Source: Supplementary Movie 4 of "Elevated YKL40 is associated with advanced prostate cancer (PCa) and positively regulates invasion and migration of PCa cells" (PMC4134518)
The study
The authors measure the secreted glycoprotein YKL40 (CHI3L1) in human prostate cancer cell lines and patient tissue, then lower or raise its level in LNCaP and C4-2B cells and test migration, invasion and growth in soft agar.

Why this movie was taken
It belongs to the monolayer wound-healing assay on LNCaP cells. Movies 3 and 4 are the scrambled-siRNA control and the YKL40-siRNA (siYKL) pair; by order this is probably siYKL, but no label confirms it. Confluent cells on poly-ornithine were treated with mitomycin C to limit proliferation, scratched with a 96-pin tool and imaged in an Incucyte (10x) every 2 h. The clock runs from day 0, 0:00 to about day 2, 0:00 (48 h). Single greyscale panel, no fluorescent marker described. The pale vertical band is the scratch; the dark areas on both sides are probably a software mask of the starting monolayer, which the paper does not explain. The scale bar value is unreadable.

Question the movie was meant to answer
How do the cells at the two wound edges behave over two days, and how much of the gap do they occupy?

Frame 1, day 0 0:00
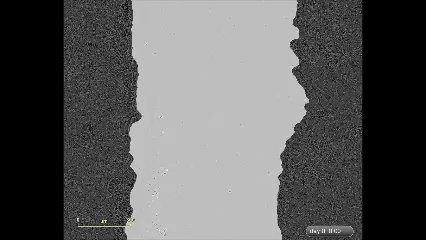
LNCaP cells come from a lymph-node metastasis of human prostate cancer. They keep epithelial E-cadherin junctions, adhere weakly to plastic (hence, probably, the poly-ornithine) and are known as slow migrators. Scratching such a sheet frees one side of the border cells from their neighbours. In other epithelia those cells then polarise toward the space, push out Rac- and Arp2/3-driven lamellipodia, grip the substrate through integrins and pull followers along by their junctions, or break away singly. Mitomycin C crosslinks DNA and limits division, so any filling of the gap should mostly reflect spreading and migration. The experiment asks whether that behaviour depends on YKL40, a secreted glycoprotein that could act back on the cells that release it; here its transcript has probably been silenced, though only comparison with the control could show an effect.

At time zero the sheet has just been cut and no response is visible. The two fronts face a gap about half the field wide, holding only scattered specks, probably debris, and no recognisable spread cells. The notches and blunt bulges along both borders, deeper on one side, most likely record where the pin tore cell clusters away rather than leader cells advancing. The probable mask hides individual cells within the sheet, so their shape and junctions cannot be judged.

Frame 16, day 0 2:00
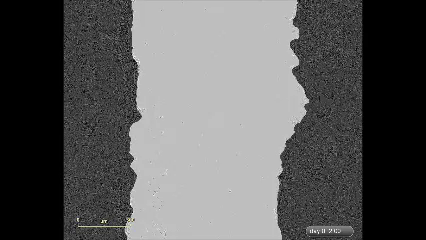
The border cells have begun, patchily, to reach into the freed space. Thin bright, textured fringes now lie just beyond the starting edge on both sides: along the shoulder and beside the blunt bulge of one front, and at a few spots on the opposite front. Because they appear on both facing borders, a sideways shift of the field cannot explain them all. The dark outline has not moved, which supports its being a fixed mask of the starting sheet, so cell material past it marks the advance.

The fringes are very narrow, and long stretches of border show none. Two hours suits early protrusion, in which Rac-driven actin assembly pushes membrane out before cell bodies follow, but probably some torn-edge cells are simply relaxing and re-spreading, or blebbing after injury. Lamellipodia cannot be resolved here. No cell has clearly detached, and the gap is essentially as wide as before, so sustained migration is not yet shown.

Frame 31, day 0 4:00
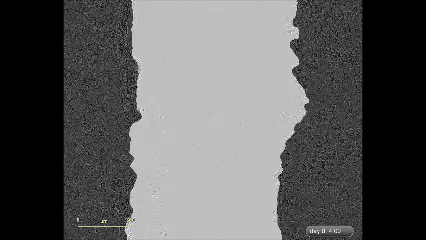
Border cells on the more deeply notched front are now reaching farther into the gap, but only at a few places. Beside the large recess, a faint crescent-like rim lies well past the starting edge, about a seventh of the gap's width out, where the previous frame showed only a small bright fringe. Nearly featureless ground separates the rim from textured cell material hugging the border. This could be one broad, thin lamella, probably actin-driven and held by new integrin contacts, whose flat middle lacks contrast; a loosened cell lying off the edge would look similar. Farther along the same front, a patch of about the same textured area has spread out of a notch, staying in contact with the sheet.

On the opposite front, the fringe at the shoulder persists and now runs slightly farther along the border. Persistence and outward growth favour active spreading over brief post-injury blebbing, though two-hour sampling cannot exclude repeated blebs. Long stretches remain still and the gap is barely narrower, so the sheet is not advancing as a unit; whether cell bodies follow these extensions is not yet visible.

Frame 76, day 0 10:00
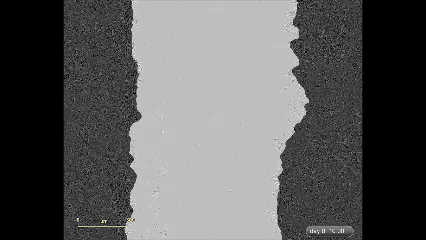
The more deeply notched front is now moving cell material into the gap at several sites, and one cell may have come loose from it for a time, while the opposite front has barely changed. By 6:00 the crescent off the large recess had become a small spindle with open ground behind it. By 8:00 it lay farther along the wound edge and slightly farther out, a shift of about a tenth of the gap's width in four hours, and by 10:00 it was gone from there. A detached, migrating cell fits this better than a lamella's rim; a short streak now nearer the sheet could be the same cell rejoining or a new process. Behind it, textured material fills much more of the recess, probably thicker cell parts or whole bodies pulled in by integrin traction and actomyosin contraction.

A new lobe with streaky edges has appeared on the slope beside the recess, and narrow processes reach from the notches and the straighter border. Several border cells therefore seem to be probing separately rather than following one leader. Across the gap, the shoulder fringe persists but stays narrow, with a thin fringe appearing along the border above it. The fronts may differ in injury, cell density or adhesion; the frames cannot say which. Most of the gap remains empty, in keeping with slow LNCaP migration, and no YKL40 effect can be inferred without the control.

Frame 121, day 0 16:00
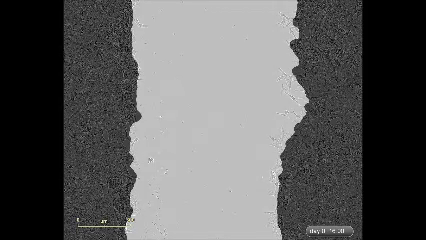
Border cells on the more deeply notched front are now stretching into the gap as long, thin, partly branched extensions instead of advancing as a smooth sheet. In the large recess, the textured material has resolved into crossing strands, mostly between 10:00 and 14:00, and their outer tips have since gained little. This weakens my earlier reading of continuous filling by thicker cell parts, although flat lamellae could lie unseen between the strands. LNCaP cells are often spindle-shaped, so the strands are probably elongated cells or processes whose tips grip the substrate while their rears stay attached to neighbours.

The opposite front sends out a new spiky process on its straight upper border and a small patch beyond the blunt bulge, while its shoulder fringe has shrunk. Protrusions there are therefore partly reversible, perhaps because adhesions fail to hold them. A rounded body that appeared in the gap by 12:00 has neither spread nor travelled; its abrupt arrival suggests a settled loose cell or debris, not a migrant.

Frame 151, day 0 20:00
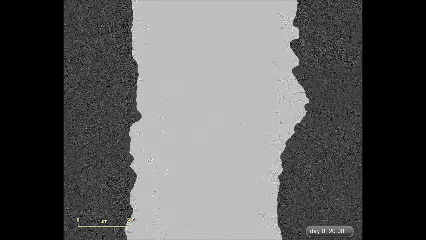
Most border cells are remodelling their extensions more than gaining ground. In the large recess, the long straight strand and its crossing neighbours have given way to curved, differently connected strands that cover about the same area as at 16:00. Cells there are probably making and releasing integrin contacts, with protrusion in one place offset by retraction in another. Elongated cells swivelling around attached rears would look the same. One strand low in the recess is an exception: by 18:00 it had lost its visible link to those behind, and over both steps it shifted outward by about a twentieth of the gap's width in all. It may be a cell pulling free, although a thin tether could be hidden.

Other real gains are local. On the same front, the streaky lobe on the slope reaches slightly farther, and cells along the lower, previously straight border have sent out a branched cluster, so deep notches are not required for outgrowth. Opposite, the upper process has lengthened and the patch below the blunt bulge has broadened, while the shoulder fringe has almost gone. This front is therefore slow rather than inactive. A small body off the notched border, present since 18:00 where an arm's tip had been, may be another loosening cell. Most of the gap remains open, and the rounded body has not moved.

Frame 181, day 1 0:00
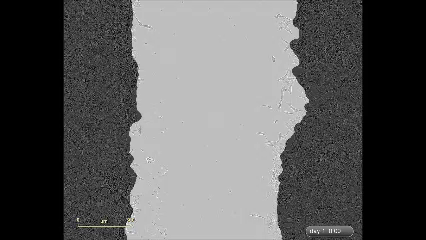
Border cells on the more deeply notched front have moved from mainly remodelling to local outward gain. On the lower, straighter border, the branched cluster has sent out a long, thin process whose tip moved outward over both two-hour steps. The lobe on the slope also reached farther, mostly in the first two hours. Continued gain in one direction suggests that these cells, or their leading processes, are polarised, probably with adhesions now holding at the front.

In the recess, cells are still rearranging: one long strand now runs roughly parallel to the border, so elongation need not point into the gap. The streak that cleared the recess strands by 20:00 has kept moving outward over both steps and turned to point into the gap, still with no visible link. It could be a detached cell, or the tip of an unseen thin process. The small body off the notched border looks more elongated and has slid along the wound edge more than outward.

Opposite, the upper process lengthened only slightly and the patch below the bulge reshaped. At half-time, extension remains scattered and most of the gap is empty.

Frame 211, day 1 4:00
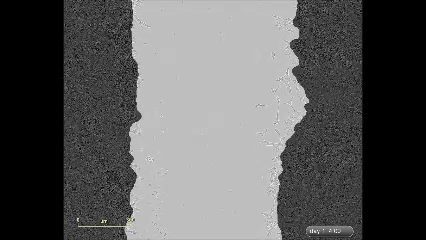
Border cells on the more deeply notched front are still moving outward, but single long processes are proving unstable. On the lower, straighter border the thin process held to 2:00, then was gone by 4:00, leaving a shorter, broader tuft against the sheet. That corrects my suggestion that its adhesions were holding: the tip probably lost its grip and actomyosin contraction pulled it in. Just below the slope, by contrast, the fringe has widened and spread along the border, as if several neighbouring cells are spreading out together.

The unlinked streak beyond the recess moved outward over both steps, still with no visible tether, so a detached, elongated migrating cell is now more likely, though a hidden thin link remains possible. Behind it, the strand parallel to the border has lengthened and shifted outward, while the other strands keep rearranging.

Opposite, the upper process gained nothing and only a small tuft low on the border grew. Most of the gap remains empty.

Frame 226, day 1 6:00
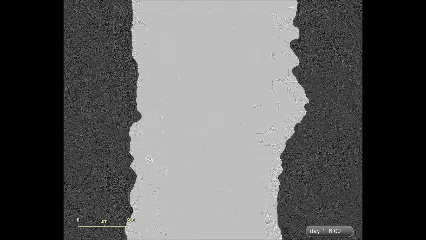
Cells in the large recess have pulled back or swivelled over these two hours, while those on the neighbouring slope have kept extending. The long strand parallel to the border has shrunk to a short remnant in the same place, and several inner strands have gone or been replaced by a branched one nearer the notches. Its outward shift therefore did not carry the recess front forward. Probably its end adhesions released and actomyosin shortened the cell or process, although a flattened part could have lost contrast.

On the slope, formerly separate pieces now look like a branched cell body with a long arm into the gap, beside a second process from the border; this could be one elongated cell or two in contact. The unlinked streak has tilted and moved slightly outward again, which strengthens the case for a detached, slowly migrating cell.

Opposite, the patch below the bulge sends out only a faint short tail, and the upper process holds its length. The rounded body still has not spread, and most of the gap remains open.

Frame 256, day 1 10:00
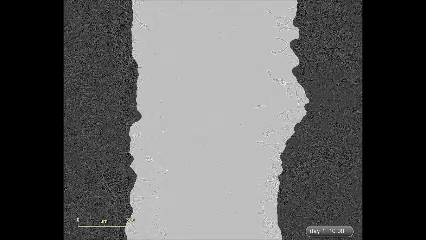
Border cells on the notched front are trading extensions again, with some reaching out while neighbours let go. Beside the upper notches, thin curved processes have lengthened, and one now seems to run from the sheet to the small body lying off the border. That body is therefore more likely the tip of a tethered cell than a loosened one, unless the process has only grown out to touch it. In the recess, the branched strand has become a longer diagonal one pointing into the gap, mostly by 8:00, while the last remnant of the parallel strand has vanished.

On the slope, the long arm has shortened into a compact body, so its gain did not hold, probably through adhesion loss and actomyosin contraction. The lower fringe has broadened modestly. The unlinked streak has rotated but stopped advancing, so its persistent migration is now less certain.

Opposite, a thin process has lengthened below the lower bulges. The rounded body changes outline from one step to the next, as it has since it appeared, but neither spreads nor travels, so it still looks like settled loose material. The gap remains largely open.

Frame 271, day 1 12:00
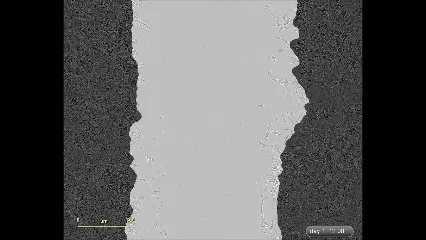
The border cells on the notched front are now elongating along the wound edge as well as into it. On the lower border, a long thin strand has formed roughly parallel to the sheet, with a nearly featureless strip behind it. It could be the outer rim of a broad, flat lamella shared by neighbouring cells, or one spindle-shaped cell lying sideways; the first would mean covered ground, the second would not.

On the slope, the compact body has given way to longer, curved, branched strands, so these cells are extending again after their contraction, probably through renewed actin protrusion and adhesion. The recess diagonal holds its reach. The body off the upper notches persists, but its apparent tether is less clear, so my tethered-cell reading is weaker. The unlinked streak has shortened without advancing.

Opposite, the upper process has lengthened and a small one has appeared below it, while the lower process holds. Most of the gap remains open.

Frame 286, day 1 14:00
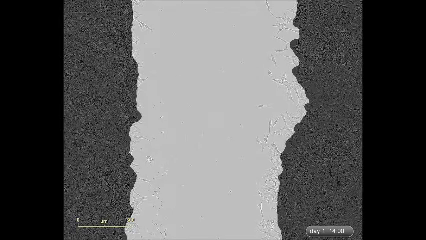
Cells on the lower, straighter border of the notched front are now spreading as a broad group, while their long outer strand breaks up. The textured fringe just above that strand has widened outward and filled the upper part of the nearly featureless strip behind it; only a short lower piece of the strand remains, reaching no more than slightly farther out. Ground behind an early extension is therefore being occupied here, probably by neighbouring cells spreading through renewed adhesion. Whether the strand was a lamella's rim or a sideways cell stays open, since its upper part may simply have merged into the fringe.

On the slope, the curved strands have straightened into one lying along the wound edge, but the outermost tips have gained nothing, so cells there are turning rather than advancing. The recess diagonal has become more branched near its base without extending its reach. The unlinked streak has not travelled, further weakening the case for persistent single-cell migration. The opposite front is almost unchanged, and most of the gap remains open.

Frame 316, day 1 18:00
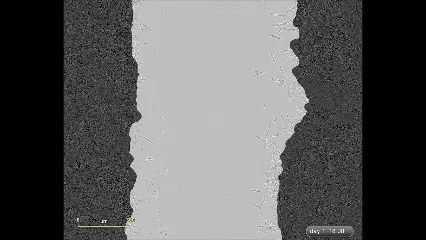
At least one cell now appears to be leaving the notched front. A body at the outer end of the recess diagonal, already set apart by open ground at 14:00, moved outward over both two-hour steps by about a fifteenth of the gap's width in all. A detached, migrating cell fits, probably after its rear adhesions released, though a very thin link could be unseen. It is a different object from the body off the upper notches, which has instead stretched into a spindle lying nearly along the wound edge, with little outward shift. The unlinked streak beyond the recess did the opposite of the leaving cell, shortening into a compact body and slipping slightly back toward the sheet, so single cells here do not keep a steady direction.

On the lower border, the outer strand has become a branched shape reaching farther out, which favours an elongated cell over a lamella's rim. A small piece that was at the outer side of the fringe above it now lies farther out with a gap behind, while the fringe covers about the same ground as before. The group spreading has therefore held, and one edge cell is probably moving ahead of it.

Processes at the notches have lengthened locally, while slope cells have rebranched with almost no gain. Opposite, one process below the blunt bulge has lengthened. Most of the gap remains open.

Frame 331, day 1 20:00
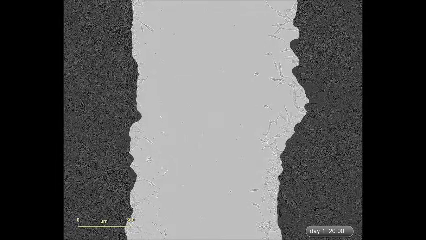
Cells on the notched front are contracting and reshaping in this interval without giving up much ground. On the slope, the outermost arm has pulled back and its cell material has gathered into a denser, branched cluster nearer the sheet, probably as front adhesions released and actomyosin shortened the cell. Beside the notches, the long outer spindle has gone, leaving a small compact fragment slightly farther out than its upper end, while thicker strands have formed closer in. That could be the spindle-shaped cell rounding up, with different neighbours extending behind it, or one cell drawing most of its length back.

The body that left the recess diagonal has become small and round, with only a slight outward shift. It has probably lost most of its spread contacts, so the migrating-cell reading is less secure; a rounding, dying cell would look similar, and mitomycin C makes division unlikely. The branched cell off the lower border has also lost some of its arms, while the separate piece above it moved slightly farther out.

Opposite, existing processes hold their positions with at most slight lengthening. Neither front makes a net advance, and most of the gap remains open.

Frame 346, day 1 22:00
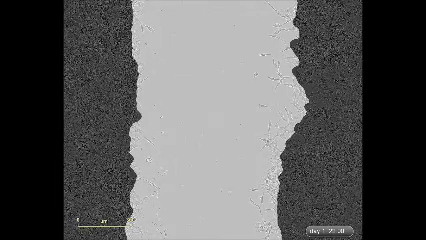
The notched front is extending again after its contraction, so the last retreat was a phase of remodelling, not a lasting loss of motility. The fragment left beside the upper notches has become a larger, elongated body reaching farther into the gap, with open ground behind it. A detached cell re-spreading is now more likely than a leftover tip, though a thin link could be unseen. The compact body beyond the recess has also elongated again and slipped slightly outward, which suggests a living cell cycling between rounding and spreading. The small round body nearby shows no such recovery, so its fate stays open.

On the slope, cells have formed a star-like cluster with a new arm lying along the wound edge, and gain little outward. Off the lower border, a branched process has lengthened outward. Such many-armed shapes probably reflect competing protrusions without stable polarity. Opposite, only a low process has lengthened slightly. Most of the gap remains open.

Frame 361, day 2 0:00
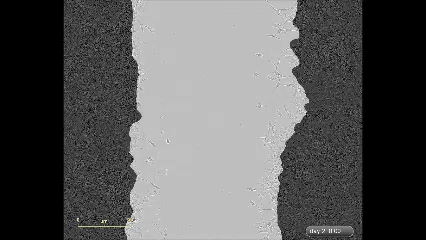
The border cells end the two days still extending and contracting locally, without closing the wound. On the notched front, the star-like cluster on the slope has lost its clear arms and another many-armed group near the notches has reshaped, while the branched process off the lower border has broken into shorter pieces. An elongated body just above it now lies slightly farther out. The body off the upper notches and the one beyond the recess have both moved outward at front and rear, which fits translocation of whole cells rather than only a rear drawing in; both look more compact.

Opposite, existing processes lengthen slightly. A compact body has appeared beyond one of them; with no earlier track, it is more likely settled loose material than a migrant.

Well over half the gap remains empty. Yet the cells have gained ground: the average reach of cell material past the starting edge has grown through most of the movie to about a tenth of the gap's width on the notched front, and a few hundredths opposite. Single processes are short-lived, probably because adhesion and polarity are unstable, but spreading cells occupy the ground behind them. The advance is slow and uneven rather than absent. Whether lost YKL40 contributes needs the control.

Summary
Scratching frees LNCaP border cells from their neighbours on one side. Such cells typically respond by pushing out actin-driven protrusions, gripping through integrins and pulling forward; mitomycin C should limit filling by division. Here, small fringes appeared on both fronts by 2:00 and broader extensions on the more deeply notched front by 4:00; one small spindle lay free of that front at 6:00 and 8:00. From about 10:00 to 16:00 the same front sent out long, crossing, branched processes, while the opposite front responded weakly. From 20:00 to day 1 14:00, cells extended, retracted and turned, and single processes were often lost: a thin process on the lower border vanished by day 1 4:00, and a long slope arm shortened by day 1 10:00. Behind them, however, spreading cells filled ground, most clearly along the lower border from day 1 6:00 to 14:00. The farthest processes of the notched front stopped gaining after about day 1 4:00, while its average reach continued to grow. Several probably detached cells shifted outward, two of them over the last four hours. At 48 h the advance was slow and patchy, and most of the gap was empty.

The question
The movie answers the behavioural question largely. Cells at both edges become protrusive, but advance unevenly, mixing separate elongated or branched cells with a slowly widening fringe. Comparing day 0 0:00 with day 2 0:00, the average reach of cell material past the starting edges grew by roughly a tenth to an eighth of the gap's width, counting both sides, with the farthest attached processes together spanning about a quarter to a third. The notched front contributed about three to five times as much as the other. Actual occupancy may be lower because open ground lies between processes, or higher if thin lamellae go unseen. The companion Movie 3, probably the scrambled control, shows similar scattered processes and somewhat more reach, about a seventh to a sixth of its gap, mainly because both of its fronts advanced. That is the direction expected if silencing YKL40 slows migration, but with one field each, unlabelled treatment and no knockdown measurement here, it cannot show that YKL40 matters.

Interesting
First, the fronts differ: both had fringes by 2:00, but the notched front pulled ahead by 4:00 and reached farther from then on. Edge injury, local density or adhesion might set responsiveness. I am confident of the difference, not its cause; in Movie 3 the more deeply indented front reached somewhat less than the other, so indentation alone does not predict advance. Compare many scratches, scoring edge roughness and density, with stencil-made gaps as an uninjured control.

Second, individual processes extend, branch and retract while the average front creeps forward, suggesting short-lived adhesion or weak polarity at the tips with slower spreading behind. The cycling and the slow gain are both clear; the mechanism is a guess. Image LifeAct and paxillin every minute, and vary the integrin ligand or inhibit ROCK. LNCaP cells can also grow neurite-like processes (PMC8244869), and serum deprivation raises neuron-specific enolase over several days (PMC5023108), so staining for that marker would test whether some processes reflect neuroendocrine differentiation.

Third, several bodies ahead of the notched front move as if single cells leave the sheet. The one beyond the recess moved outward from about 16:00 to day 1 6:00, covering nearly a sixth of the gap's width, then stalled, slipped back and moved out again, changing between elongated and compact. Another left the recess diagonal after day 1 14:00 and then rounded. I am fairly sure of the movement, less of detachment, since thin tethers could be hidden. Track sparsely membrane-labelled cells with E-cadherin and a caspase reporter, separating migration from shedding and death.

